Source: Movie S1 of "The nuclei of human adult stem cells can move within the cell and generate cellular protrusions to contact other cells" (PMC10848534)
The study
The authors culture mesenchymal stem cells from the bone marrow of healthy human donors (hBM-MSCs) and use time-lapse and confocal microscopy to study cell shape and the shape and position of nuclei when the cells are placed in neural induction medium.

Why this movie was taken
It is the comparison condition without neural induction. Cells were electroporated with histone H2B-eGFP and kept in basal, non-inducing medium. Green is H2B-GFP, which labels chromatin and so the nucleus of transfected cells only; the grey image appears to be phase contrast, showing all cells (the caption does not name it). Single panel, overlay. Yellow arrows mark a transfected cell, white arrows a non-transfected cell. Widefield microscope, 40X objective; the methods give one image every 10 min. The printed clock (hours:minutes:seconds) runs from 0 to about 20 h 10 min. Scale bar 10 µm.

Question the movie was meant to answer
In medium without neural induction, what do the cells and their nuclei, transfected and non-transfected, look like and do over time?

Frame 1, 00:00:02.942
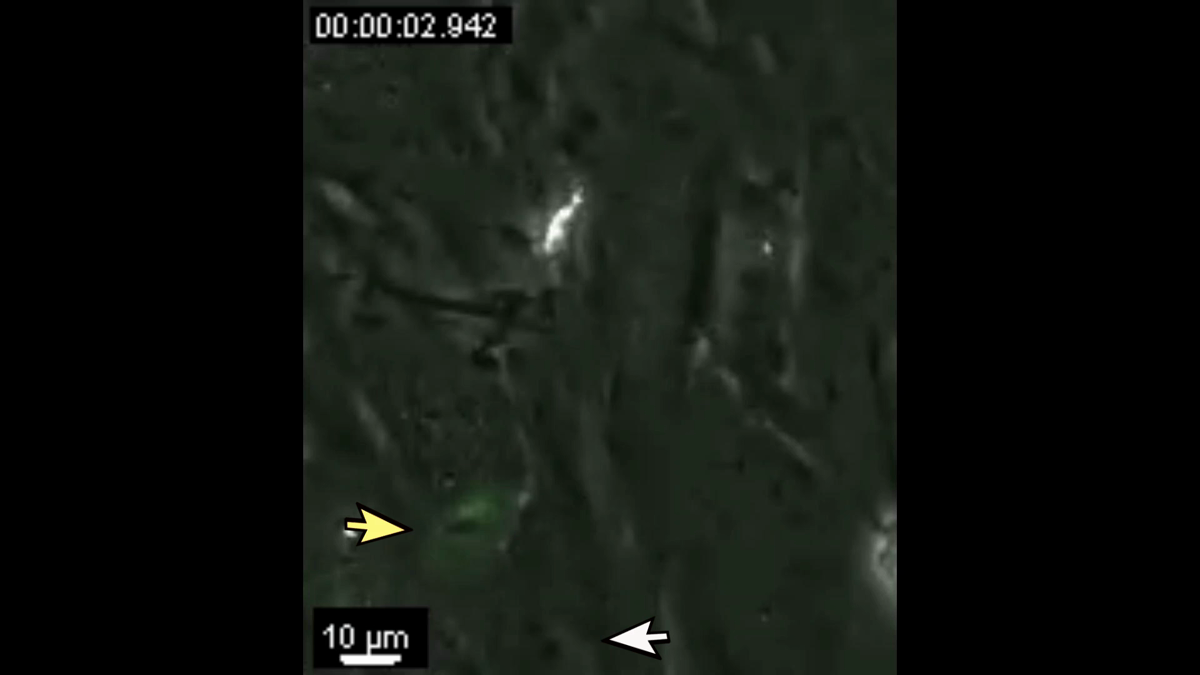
Human bone marrow mesenchymal stem cells are adherent, fibroblast-like cells that spread thinly on the dish. Actin stress fibres and focal adhesions keep them stretched, and that tension, passed through the cytoskeleton to the nuclear envelope, normally helps hold the nucleus flat and oval. Work on other adherent cells shows that nuclei can round up, deform or shift when this tension changes, so nuclear behaviour can reveal cytoskeletal remodelling. Here the cells stay in basal medium, giving a baseline for how much they and their nuclei move without a neural-inducing signal.

At the start the culture is mostly spread and attached: long, faint cell edges run roughly alongside one another, with the low phase contrast expected of thin cells. The marked transfected cell carries weak, patchy H2B-GFP about the size of a nucleus, so some histone fusion protein has been made; the dimness could mean low expression or a nucleus out of focus, and its outline cannot yet be read. The marked non-transfected cell is so flat that its nucleus is barely distinguishable. A strongly refractile body at the edge of the field is probably a rounded cell, dividing, loosely attached or dying, and the narrow bright one may be a retracted cell or a remnant.

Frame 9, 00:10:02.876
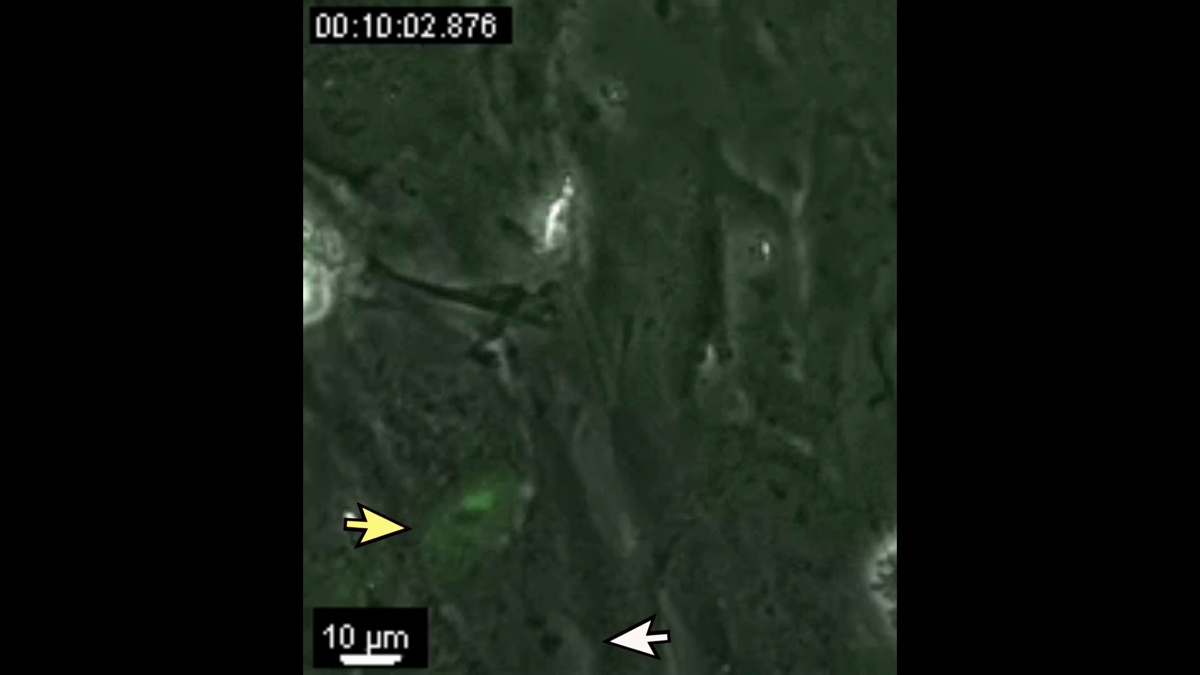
The spread stem cells largely hold their places over these ten minutes, as expected of cells anchored by adhesions with no inducing signal. The transfected cell's nucleus now reads as a faint oval a little over 20 µm long, a plausible size for the flattened nucleus of a well-spread MSC. Its H2B-GFP stays uneven, with a compact bright patch toward one end and a darker spot beside it. The dark spot could be a nucleolus, which contains little histone, and the patch could be dense chromatin or aggregated fusion protein. The GFP-channel haze rose over much of the field, so the clearer nucleus is not evidence of new H2B-GFP synthesis.

The main change is a large, refractile rounded cell that has appeared at the field's edge, beside spread neighbours. A loosely attached cell drifting or moving in seems likelier than a local cell rounding up so quickly, but one interval cannot decide. The non-transfected cell remains flat; a dark nucleolus and part of a pale nuclear border can now be made out, but not the whole outline.

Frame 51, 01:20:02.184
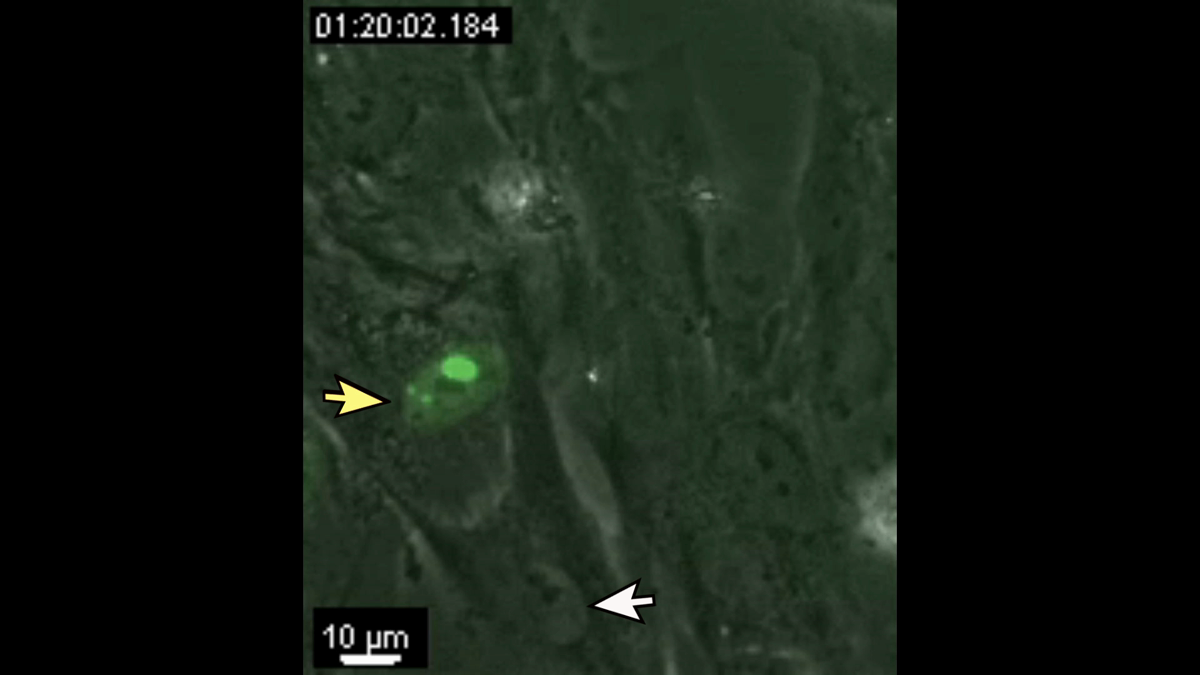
The transfected cell is moving its nucleus without any inducing signal. Over these 70 minutes the H2B-GFP nucleus travels toward the granular cytoplasm and the dark strand beyond it, covering roughly 18–20 µm more than the modest shift shared by the field. It stays oval, so it moves without obvious deformation. A phase-bright ridge gathers just behind the nucleus between 00:40 and 01:10, then gives way to a pale, rounded margin of cytoplasm. The rear edge may have contracted as the nucleus moved away and then spread again. The nucleus is therefore probably being repositioned within the cell as well as carried with it, perhaps by actomyosin or microtubule motors.

H2B-GFP brightens steadily and resolves into one large patch, small foci and dark, nucleolus-like gaps. Accumulating fusion protein and better focus could both contribute. The patch persists, but aggregate and dense chromatin remain indistinguishable.

The non-transfected cell stays flat and its oval nucleus is now faintly outlined; its nucleolus shifts only about 4–5 µm more than the field. The rounded cell that had just appeared was gone within ten minutes, favouring a loose, drifting cell. The narrow bright body has become broader and dimmer, possibly by respreading.

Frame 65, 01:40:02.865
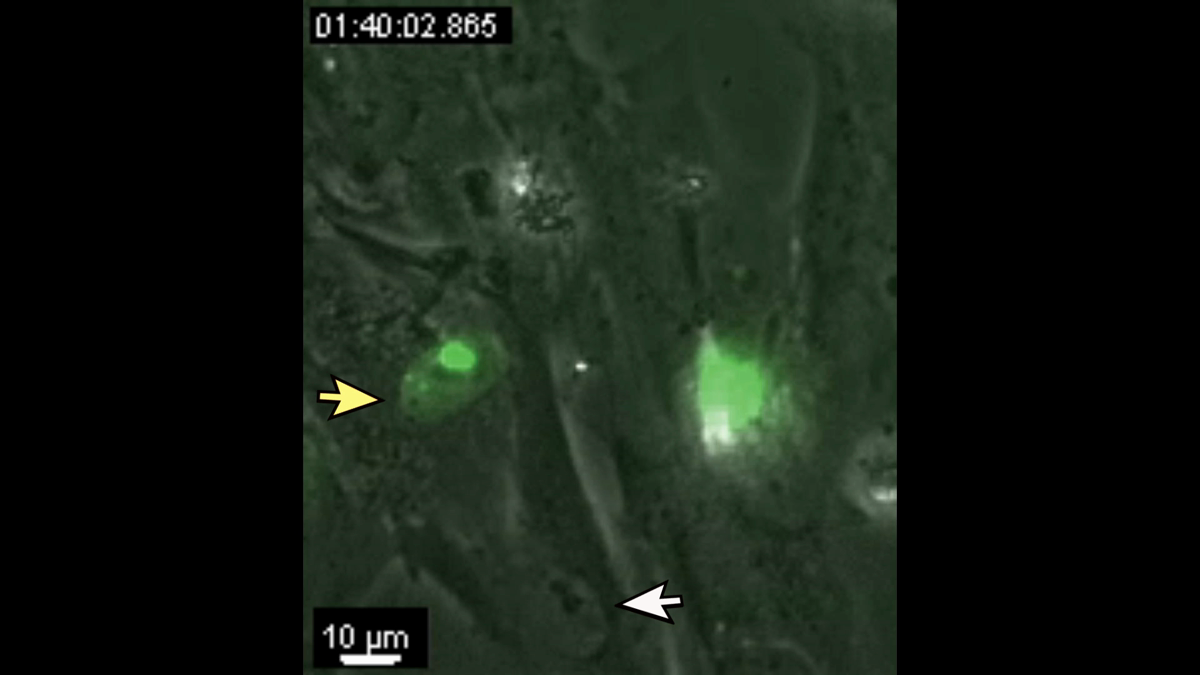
A second strongly labelled cell has reached the field, and it most likely drifted in loosely attached. Its H2B-GFP goes from absent to saturating within ten minutes, too fast for new synthesis. The body is thick and refractile, and it now covers a spread, unlabelled cell whose oval nucleus and nucleoli were plain until then. It may be a rounded or dying electroporated cell. Saturation hides its chromatin, so mitosis cannot be ruled out. A small phase-bright wedge appeared at its margin ten minutes earlier, so a cell process was perhaps already there.

The marked transfected nucleus has nearly stopped relative to the field and stays oval, with its bright patch intact, so its movement is intermittent. The rounded cytoplasmic margin behind it fades, probably as that part of the cell flattens.

The marked non-transfected nucleus, now clearer with dark nucleoli, shifts about 5 µm toward the neighbouring slender cell without deforming. Nuclear movement in basal medium is therefore not confined to transfected cells.

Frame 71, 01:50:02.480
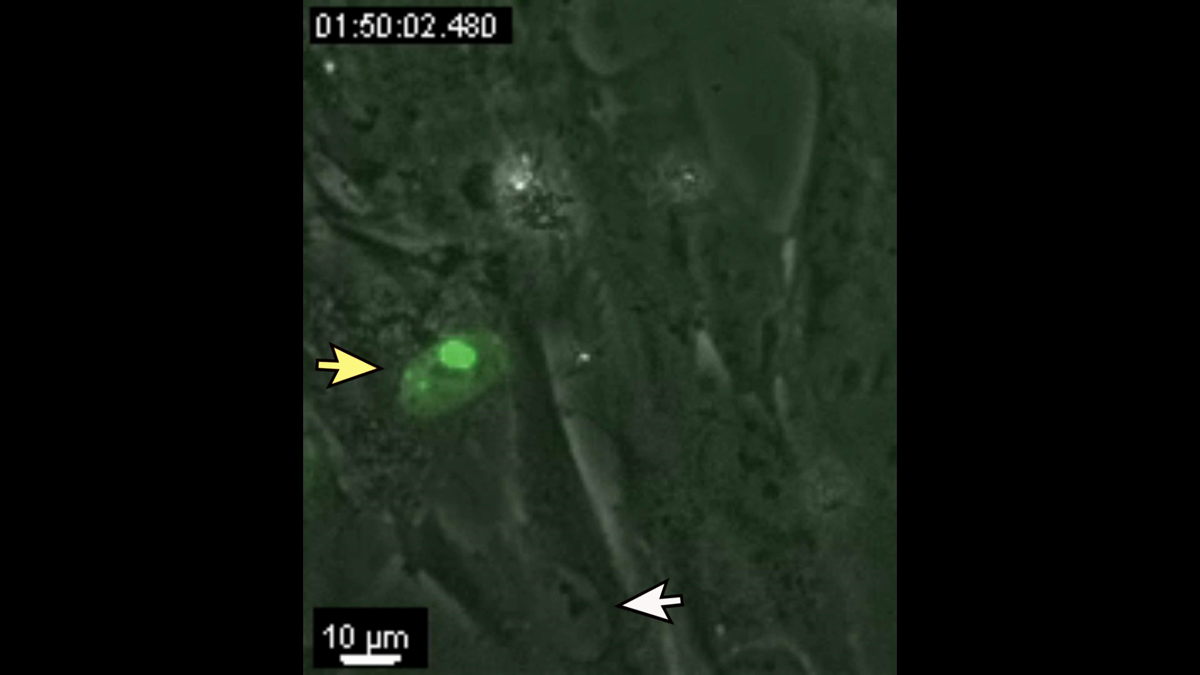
The strongly labelled cell has left within ten minutes, so it was never anchored to the layer. Its H2B-GFP vanishes together with its thick, refractile body, leaving no labelled fragments behind. Detachment and drift explain this better than loss of the protein or lysis in place. It was probably a loose electroporated cell, perhaps dying, so its brightness says little about attached cells. The refractile body at the field's edge has also lost its bright rim. It had stayed at that edge since the start, about 100 minutes, so it was probably a tethered, rounded cell rather than a passing one; a faint disc nearby could be that cell flattening or lifted out of focus, or another cell.

The spread cells the visitor covered remain, with a faint oval outline and dark, nucleolus-like spots visible again. The phase-bright wedge also persists, so it belongs to the attached layer, probably a thickened cell edge, rather than to the visiting cell as I had allowed.

The marked transfected nucleus stays oval and almost still, its bright patch and foci unchanged, which extends its pause. The rounded margin behind it is now barely visible, consistent with flattening. The non-transfected nucleus also holds its place and shape.

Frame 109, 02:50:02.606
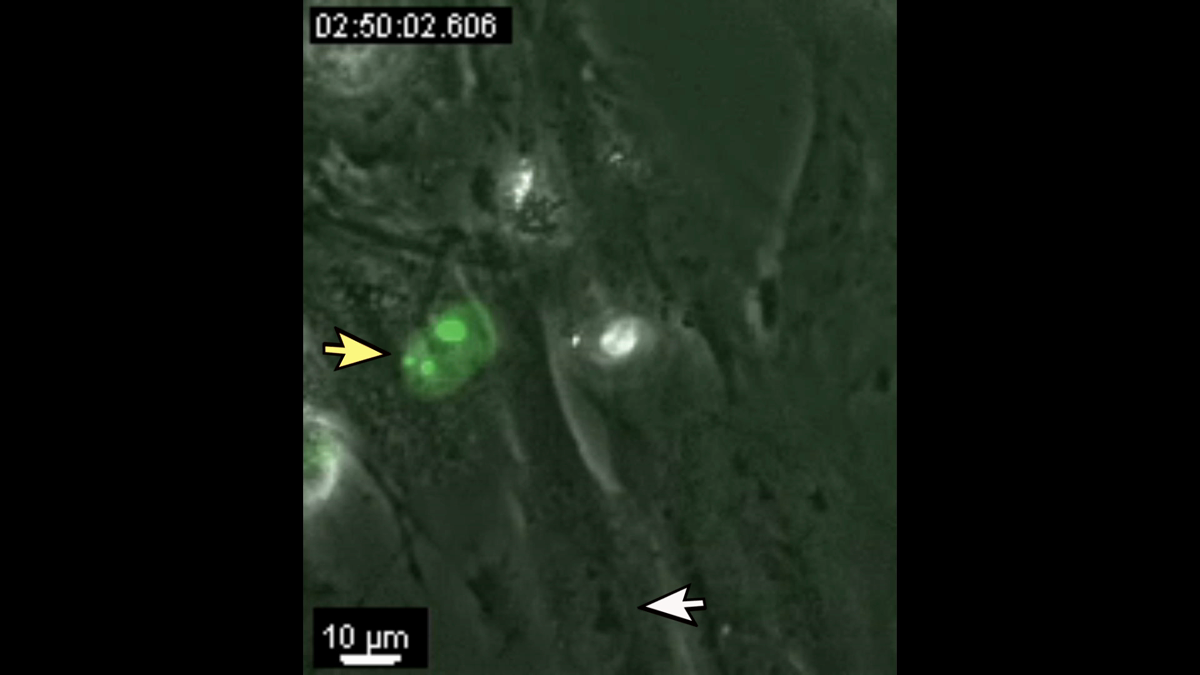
The transfected cell pulls its margin in against its nucleus, which becomes slightly shorter and blunter and begins to turn. A phase-bright ridge forms beside it and sharpens over the hour, briefly making a small corner before smoothing into an arc. The nucleus advances only about 2–4 µm beyond the layer, mostly in the first half hour, while its long axis and its H2B-GFP foci swing together by roughly 15–20°. Local cortical contraction could retract the edge, compress the nucleus and start to turn it, though a neighbour's edge overlapping it is possible. H2B-GFP foci gradually become larger and brighter, through accumulation, better focus or both, while the large patch stays intact but draws in from nearly 7 µm to about 5 µm long.

A weakly labelled cell at the field's edge develops a strong refractile rim over about 20 minutes where diffuse H2B-GFP already lay. It probably rounded up from an attached state; mitosis or detachment could follow, but no condensed chromosomes are resolved.

The non-transfected cell's nucleoli shift roughly 6 µm toward the slender neighbour, continuing its slow displacement, although its nuclear outline is too faint to judge shape. The small refractile body beside that neighbour appears within ten minutes and is probably loose.

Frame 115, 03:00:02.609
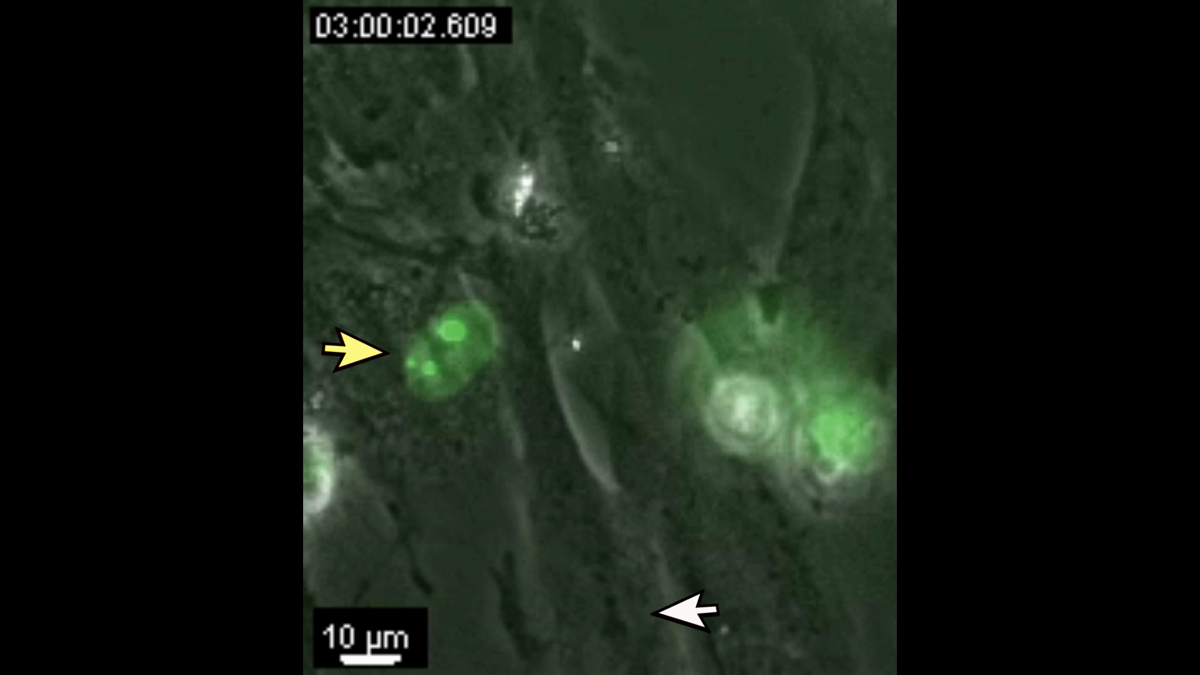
Loose transfected cells have probably drifted over the attached layer again. Two rounded bodies, each roughly 12 µm across, with a diffuse patch of H2B-GFP beside them, now lie over spread cells that showed no rounding ten minutes earlier. Their concentric phase rings fit bodies lying above the focal plane. One is strongly labelled and the other mostly refractile, so recent daughters of one division, which should share H2B-GFP about equally, are unlikely. They may be dying or poorly attached after electroporation, but their chromatin is unresolved.

The refractile body beside the slender cell disappears, supporting a loose origin, while the tiny speck next to it stays. The rounded cell at the field's edge keeps its bright rim and shifts only 2–3 µm, so it may still be tethered.

The marked transfected nucleus hardly moves and keeps its oval shape and H2B-GFP foci. The ridge along it softens, suggesting the margin is relaxing or flattening without further deforming the nucleus. The non-transfected cell stays flat, its nuclear outline too faint to assess.

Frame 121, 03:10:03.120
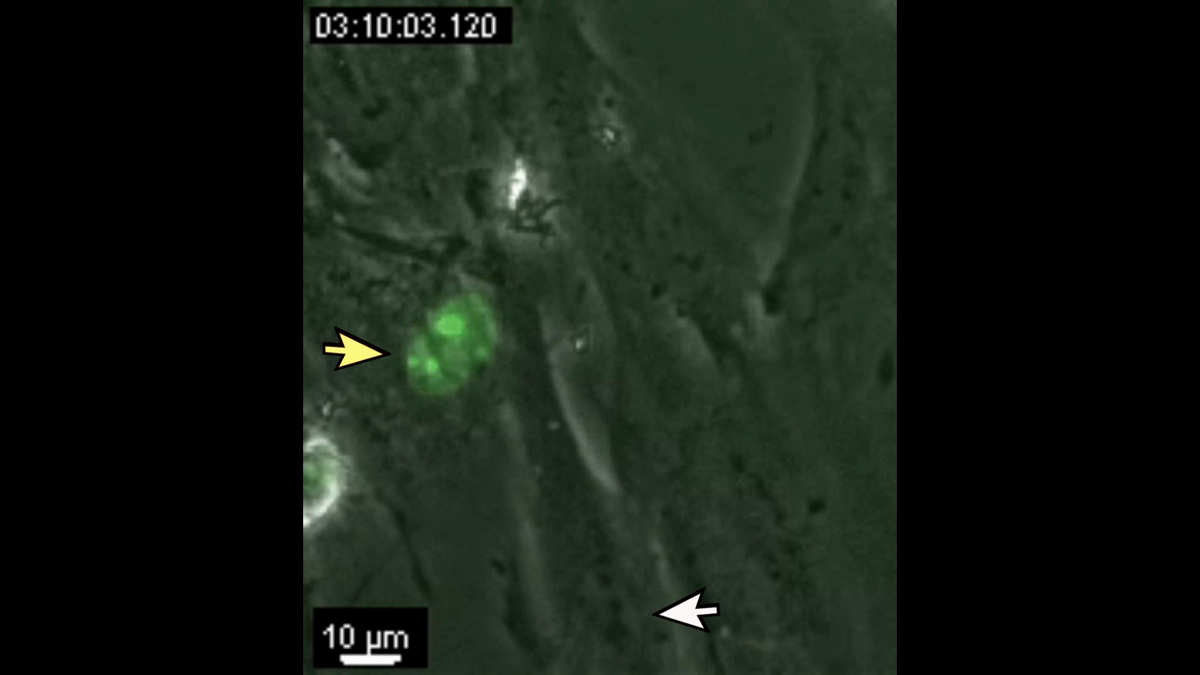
The two rounded transfected cells have left the layer together within ten minutes, as the earlier visitor did, so they were probably loose and carried off by drift rather than anchored. Their diffuse H2B-GFP goes with them and leaves no labelled debris, which argues against lysis in place. The spread cells beneath keep their edges and the phase-bright wedge, with no sign that they were disturbed.

The rounded cell at the field's edge behaves differently: it keeps its refractile rim and weak internal H2B-GFP and shifts only about 2 µm, which strengthens the case that it is still tethered. Its chromatin remains unresolved, so mitosis is neither supported nor excluded.

The marked transfected nucleus stays oval and nearly still. Its main foci persist, while smaller foci and darker gaps become clearer; a focus change, also evident in the surrounding granules, could explain this without chromatin reorganisation. The non-transfected cell stays flat, and its nucleolus-like spots barely move.

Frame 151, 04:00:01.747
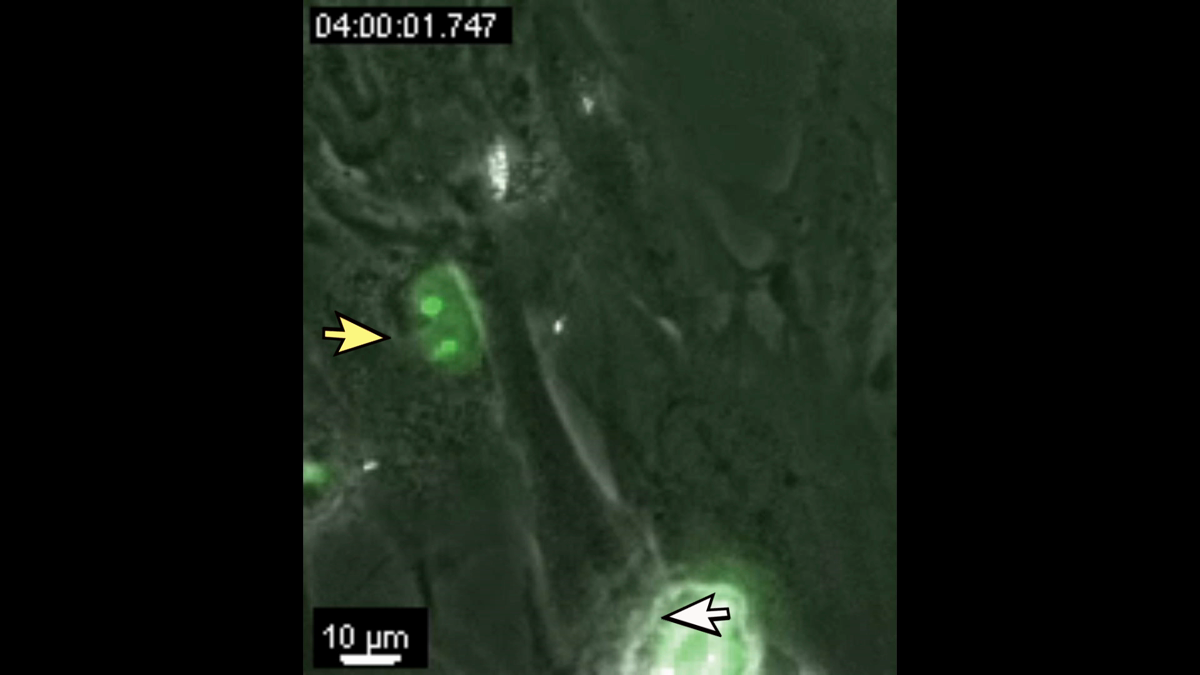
The transfected cell turns its nucleus in place. The large H2B-GFP patch and the smaller foci keep roughly the same arrangement while swinging together by about 50° in 50 minutes, so the nucleus rotates almost as a unit without its chromatin being rearranged. It shifts only about 4–5 µm and stays oval, though its flank straightens against the margin ridge, which sharpens again. Its long axis ends nearly parallel to that edge, so tension in the margin may guide it. In other fibroblasts, dynein on microtubules and actomyosin flow turn nuclei; either could act here.

The rounded cell at the field's edge loses its refractile rim between 03:30 and 03:40, leaving compact H2B-GFP. Respreading is plausible, but movement out of view or cell loss is possible, and mitosis remains undecided.

Within the last ten minutes a thick, strongly labelled cell, probably loose, arrives over the non-transfected cell and hides its nucleus.

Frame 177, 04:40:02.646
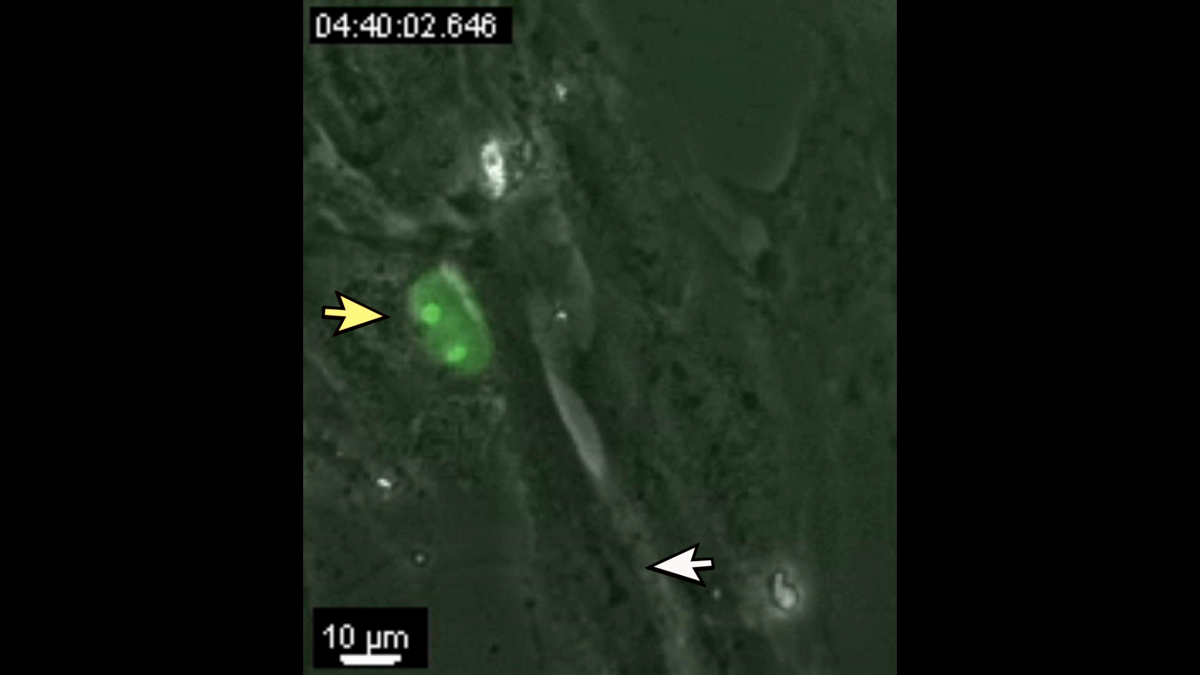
The transfected cell nearly finishes turning its nucleus. The two main H2B-GFP foci swing together by only about another 15° in 40 minutes, and the nucleus barely translates, so rotation has slowed sharply. The nucleus becomes a smoother oval tilted along the slender neighbour, and the lower focus becomes rounder. Chromatin compaction could do that, but a focus change or a slight tilt is equally plausible.

Beside it, the slender cell, or one overlapping it, gradually exposes a broad, pale margin above its spindle-shaped body, probably a spreading lamella, while the phase-bright wedge flattens away. The attached layer is thus still remodelling its edges.

The thick labelled cell over the non-transfected cell left within ten minutes, and several other rounded visitors came and went, consistent with loose cells. A small, unlabelled refractile body seen after its departure stays put for 30 minutes, probably stuck debris or a tethered remnant. The weakly labelled cell at the field's edge disappears between 04:20 and 04:30, perhaps moving out of view. Once uncovered, the non-transfected nucleus can be followed by its dark nucleoli: it holds its place until about 04:30, then starts to shift along the cell's long axis.

